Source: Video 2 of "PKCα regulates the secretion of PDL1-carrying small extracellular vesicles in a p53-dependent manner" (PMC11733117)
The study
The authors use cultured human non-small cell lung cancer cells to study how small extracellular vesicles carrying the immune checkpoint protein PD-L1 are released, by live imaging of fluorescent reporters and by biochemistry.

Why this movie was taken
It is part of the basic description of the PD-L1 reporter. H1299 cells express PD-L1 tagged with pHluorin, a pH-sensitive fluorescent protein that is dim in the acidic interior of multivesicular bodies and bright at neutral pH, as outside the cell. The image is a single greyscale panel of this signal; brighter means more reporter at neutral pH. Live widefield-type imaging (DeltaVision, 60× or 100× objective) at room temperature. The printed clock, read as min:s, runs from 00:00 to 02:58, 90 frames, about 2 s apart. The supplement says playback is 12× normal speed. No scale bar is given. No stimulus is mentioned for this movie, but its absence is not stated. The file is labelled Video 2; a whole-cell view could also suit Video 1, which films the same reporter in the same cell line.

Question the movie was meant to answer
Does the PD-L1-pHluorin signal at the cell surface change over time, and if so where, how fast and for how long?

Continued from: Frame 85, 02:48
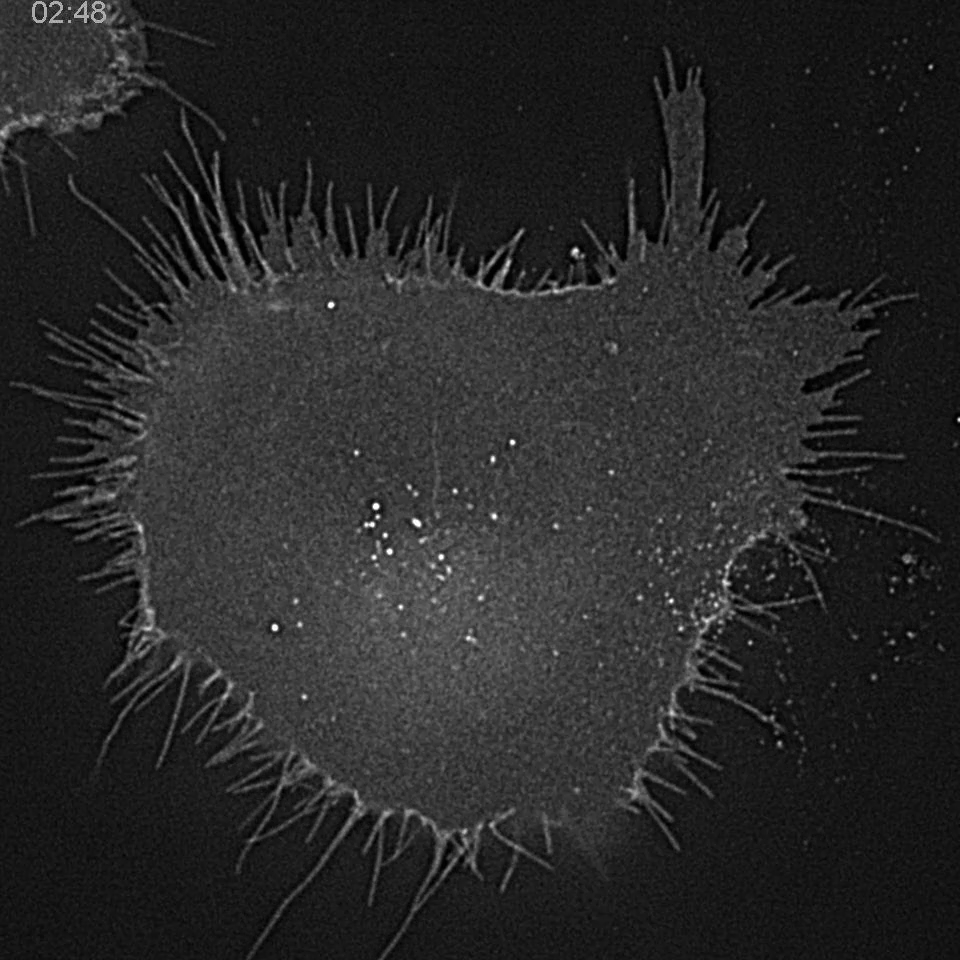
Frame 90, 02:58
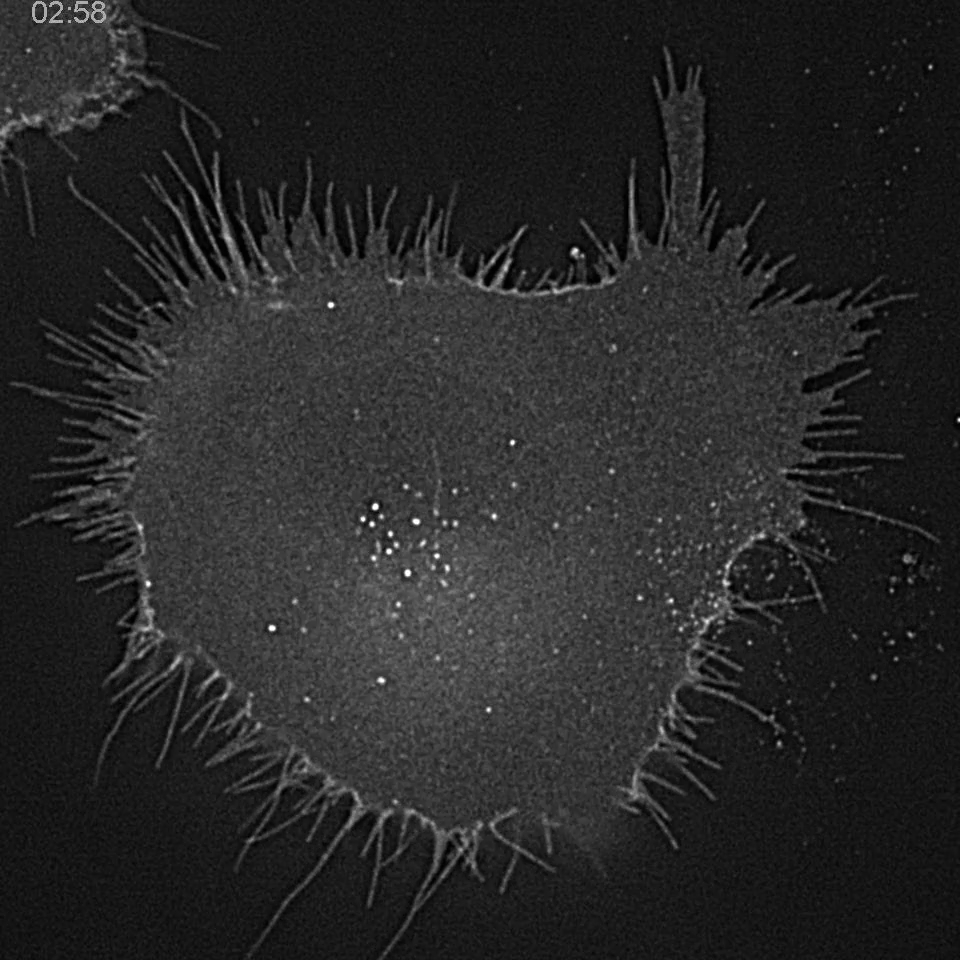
The cell is still switching on neutral-pH PD-L1 spots as the movie ends, while its broad surface pool stays steady. A spot appears low in the body by 02:54 and is still lit at 02:58; another lights up at the left margin by 02:56. Two bright ones, in the lower central cluster and below it, appear only at 02:58. They have the abrupt onset expected of MVB fusion, but their persistence cannot be tested.

PD-L1 at the upper-margin site has now lasted at least 102 s, favouring vesicles held there over free membrane spread. Transport continues: one upper-body spot comes alongside a fixed neighbour at 02:50, then runs steadily downward and dims, while another fades as it moves upward, probably both endosomes.

The faint line I left open at 02:48 persists with only slight bending, so it is not a fast vesicle's track; a membrane tubule or thin surface fold is likelier. Overall, local signal changes last seconds to over a minute, although fusion itself remains inferred.

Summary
This H1299 cell keeps a large pool of PD-L1 on its plasma membrane and probably releases a little more on vesicles when multivesicular bodies (MVBs) fuse with the surface. Inside an acidic MVB the pHluorin tag is quenched; fusion should neutralise it and make a spot appear abruptly. Such spots came on throughout the movie. Early ones (00:08–00:48) were scattered and mostly brief. One that came on at 00:48 at the left end of the central cluster lasted about 112 s. Clear candidates followed in the upper body at 01:16–01:26 and 01:42, then mainly around the central cluster, in two busy spells at 01:40–02:00 and 02:28–02:48. Lifetimes ran from seconds to over 100 s, consistent with vesicles escaping from some sites and staying trapped at others. Some bright spots sat still for 40–70 s and then ran a fifth to a quarter of the cell's width, so weakly acidic endosomes contribute too. The diffuse surface signal fell smoothly by about 40%, to the same degree over the cell body, its protrusion and a neighbouring cell, which indicates photobleaching. Filopodia persisted, with small changes, and the main cell stayed spread.

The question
Partly answered. PD-L1-pHluorin does change locally: spots switch on within about 2 s, in many parts of the body and increasingly in its centre, and last from a few seconds to over 100 s. The best case is the upper-margin spot, absent at 01:14, bright by 01:18 and still in place at 02:58; it lost only about a fifth of its signal, no more than the surrounding membrane bleached. The spot of 01:42, brightest at onset and gone after about 36 s, shows the other pattern. The broad surface pool does not rise. Abrupt, fixed onsets lasting at least 8 s numbered about 3–4 per 24 s before 01:12 and 6–11 afterwards, but focus shifted at about 01:08, so one cell cannot establish a true increase. The movie does not prove that each spot is an MVB fusion or a surface event, because focus shifts and moving endosomes can mimic one.

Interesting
1. PD-L1 stays at a few sites (upper margin, left and right of the cluster) for about 95–112 s or more, while others fade within about 6–40 s. The long ones resemble CD63-pHluorin fusion signals in other cells, which last 107 s on average, against 2 s for a membrane protein from ordinary exocytosis (PMC5839777). Some released vesicles may be tethered to the cell or trapped beneath it. I am moderately confident of the difference, less of its cause. Tetherin can hold exosomes on HeLa cells (PMC5033606), yet its knockout did not shorten CD63 signals (PMC5839777), so trapping is worth testing too. Acid pulses in the medium would show whether the spots are exposed.

2. PD-L1-bearing puncta cover the substrate beyond the indented edge, and probably continue beneath the cell. They could be an exosome trail, migrasomes or retraction-fibre remnants. The deposit is clear, its origin unknown. Longer filming with CD63 and TSPAN4 markers, then electron microscopy, could separate these.

3. Late spots concentrate in the cell centre, where mobile spots also gather; one bright spot visibly ran there at 00:42–00:54. Microtubules may deliver MVBs there, but this is a guess. Imaging microtubules and testing nocodazole, alongside an MVB marker and TIRF, would separate delivery from fusion.

